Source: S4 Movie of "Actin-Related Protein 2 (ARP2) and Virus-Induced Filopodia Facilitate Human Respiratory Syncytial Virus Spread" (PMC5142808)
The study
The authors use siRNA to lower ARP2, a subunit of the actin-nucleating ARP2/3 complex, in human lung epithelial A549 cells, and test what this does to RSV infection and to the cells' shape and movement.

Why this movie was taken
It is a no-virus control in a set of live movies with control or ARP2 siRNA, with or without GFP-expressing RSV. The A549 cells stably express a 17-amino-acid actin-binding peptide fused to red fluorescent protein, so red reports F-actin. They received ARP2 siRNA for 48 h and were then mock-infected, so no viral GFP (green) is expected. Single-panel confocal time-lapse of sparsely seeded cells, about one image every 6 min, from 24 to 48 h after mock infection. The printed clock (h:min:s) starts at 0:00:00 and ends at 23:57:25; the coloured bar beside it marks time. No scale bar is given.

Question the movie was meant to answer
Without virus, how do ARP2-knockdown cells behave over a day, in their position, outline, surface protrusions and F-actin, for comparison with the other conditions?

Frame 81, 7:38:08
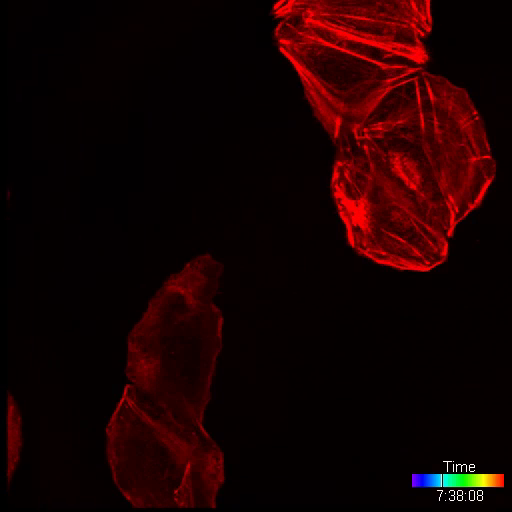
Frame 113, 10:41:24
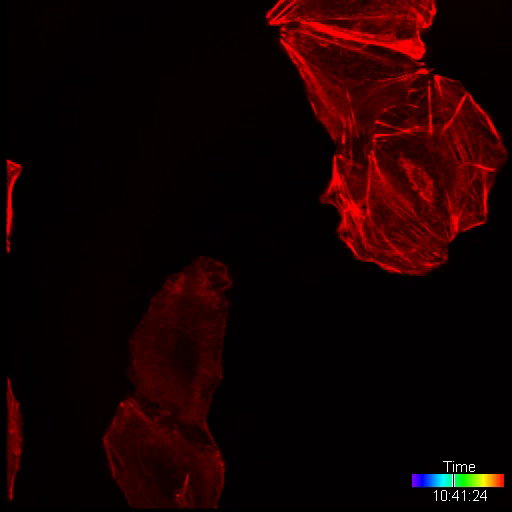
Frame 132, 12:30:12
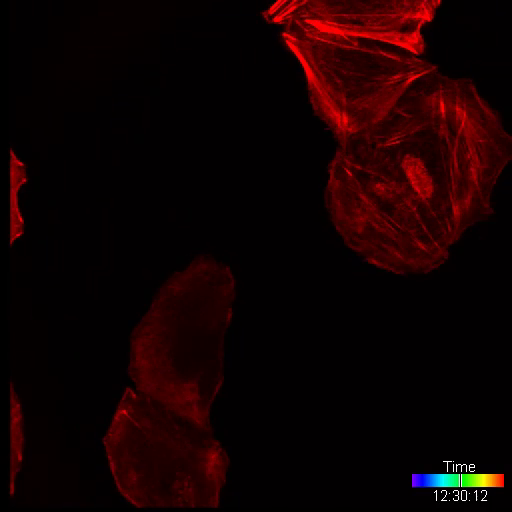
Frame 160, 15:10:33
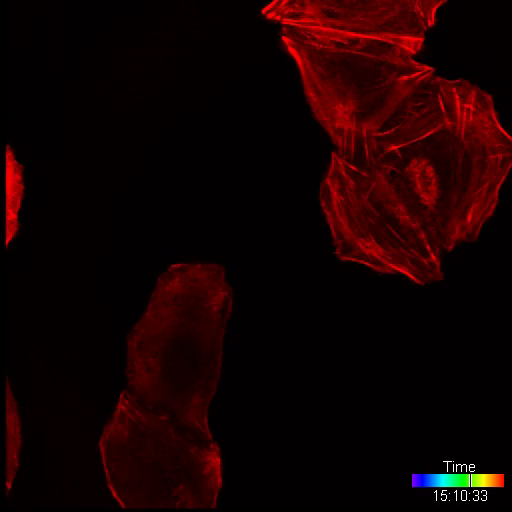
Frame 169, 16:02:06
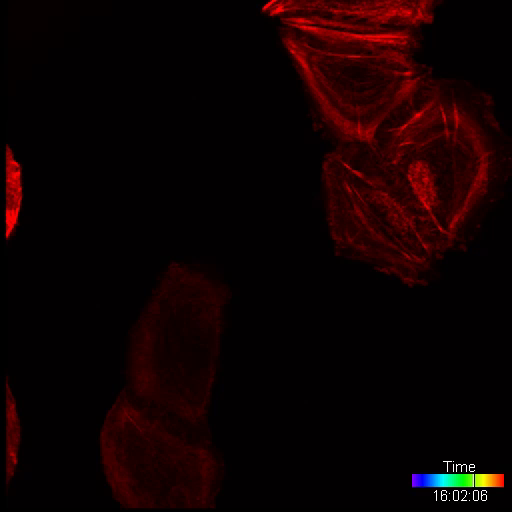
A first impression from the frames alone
A mottled actin patch lasts about 17 h and switches between oval and ribbed crescent. Seen: a granular F-actin oval appears at about 6:41 and stays beside the dark centre while nearly all other fibres turn over. At 16:47, in the same step as the inferred drop in focus, it becomes a ribbed crescent hugging the dark area. It stays a crescent through about 22:25 and looks oval again by 23:57. Inference: one tall structure may be cut at two heights, wide above and a curved strip below, beside or under the nucleus. Candidates are a microvillus-like dorsal patch, a perinuclear actin cap, a podosome-like belt or a fold at an overlapping border. Its persistence is unusual next to the surrounding stress-fibre turnover, and the background does not explain it. Continuity across the focus jump is probable but not proven.

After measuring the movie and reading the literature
Long-lasting actin patch beside a lung cell nucleus
In one lung cell with lowered ARP2, a speckled actin patch became visible beside the probable nucleus over about 1.5 hours and stayed for some 17 hours, and its sudden change from oval to crescent coincided with a refocusing of the whole picture.

Three tests cannot be run here: what the patch is made of (no markers), how tall it is (one plane), and whether ARP2 loss causes it (no rescue, few cells). The one available check on ARP2, repetition, came out against: no clear equivalent in sampled frames of the 2 other siARP2 movies or the 2 siControl movies inspected.

Within those limits, the patch is real: 1 strong example in 1 cell. A region beside the dark, probably nuclear area is no brighter than its surroundings at frames 56-63, reaches 1.7 times them by 73 and about 2.4 times by 80-81. It is then followed for about 17 h. Edges in other regions soften mildly over the onset, so it may partly have come into the slice. Assembly is favoured because early sharp frames lack it while comparably sharp frames after 177 show it.

The abrupt oval-to-crescent switch is best read as refocusing. Between 176 and 177 the whole field shifts 5.6 px, the largest change in the movie, and edges sharpen in unrelated cells. With the shift undone, all 468 crescent pixels lie within the oval, centroids 0.6 px apart. One object cut at two heights is thus likely (~88%), though this is one event without a null test. The lower plane afterwards is inferred. Widening after about frame 235 has no clear focus step and may be real reshaping.

Against the first description, the ribs have no consistent spacing and a double wall appears in only 15 of 54 frames. The patch lasts as an object, but its texture is only modestly steadier than other windows up to lag 20-40 and no steadier by lag 75. A fainter patch in the adjoining cell alternates between filled and ring-like.

Identity is inference. The nearest known structure is the perinuclear actin patch of MET-hyperactive cancer cells, live-imaged with LifeAct, dense-edged, mature by 12 h and containing internalised microvilli-like structures; those patches rotate, this one does not. MDCK microvilli-rich vacuolar compartments are another relative. An open dorsal microvillus patch or juxtanuclear Golgi/endosomal actin remain possible. Arp2/3 inhibition removes precursors of microvilli, against a simple increase on knockdown.

The paper passages and figures opened (Figs 7, 9, S4) do not report it; Fig 6 and S3 Fig surface SEM went unviewed. What is left as new is one long record of a known kind of structure in A549 cells.

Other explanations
Identity rivals:
1) Open dorsal microvillus patch on the nuclear slope: ~27%. For: mottling, different widths at two heights. Against: closed rim in several frames.
2) Juxtanuclear Golgi/endosomal actin or LifeAct-TagRFP accumulation: ~18%. For: crescent hugging the nucleus, long life. Against: sharp outline, absent in early sharp frames. Untested.
3) Membrane overlap or fold at the border with the lower cell: ~9%. For: close to the border. Against: at 177-200 border fibres lie separate from the crescent.
4) Actin-cap cables or podosome belt: ~5%. Against: granular rather than cable-like; seen at two focal heights.
5) Compression, bleaching or display artefact: ~1%. Against: local, strong, ~17 h.
Separate questions: two unrelated structures either side of 177, ~12% (against: full containment; but no null was run). Onset being the object coming into the slice rather than assembling: ~30%; for, mild softening of edges at onset; against, early frames and post-177 frames are comparably sharp, and only the latter show it.

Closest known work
Nearest: PMC10576810 (opened, passages). MET-hyperactive LoVo cells, and ~20% of GTL16 cells, form large perinuclear actin patches, seen live with LifeAct-mCherry, denser at the edge, maturing by 12 h, with internalised microvilli-like structures by TEM. Same: large, perinuclear, long-lived, mottled, rimmed. Differs: MET activation, colon/gastric cells, patches rotate; here siARP2-treated A549, staying on one side of the nucleus. Left as new: only one (perhaps two) examples in A549 and a ~17 h continuous LifeAct record.
PMC13547361 (opened, passages): MDCK vacuolar apical compartments with microvilli-rich cortex fuse at cell contacts. Differs: MDCK, calcium switch.
PMC13200699 (opened, passages): CK666 nearly eliminates apical cortactin puncta from which microvilli grow; against a simple 'less ARP2, more microvilli' account.
PMC7882613 (opened, passages): Arp3-depleted fibroblasts; no patch in passages found.
PMC12868199 (abstract only): INF2-dependent perinuclear actin rim.

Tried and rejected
Regular ribbing: no consistent period in 6 frames. Double-walled crescent: absent in 39 of 54 frames, mean profile flat-topped. Patch width set by focus throughout: weak only (Spearman -0.30 overall), noisy proxies. Exceptional texture stability: modest to lag 20-40, none by lag 75. Onset with perfectly constant focus: not upheld, edges soften mildly. Equivalent in S3, S5, S6, S9: no convincing long-lived match; few cells and different focal heights make absence weak evidence.

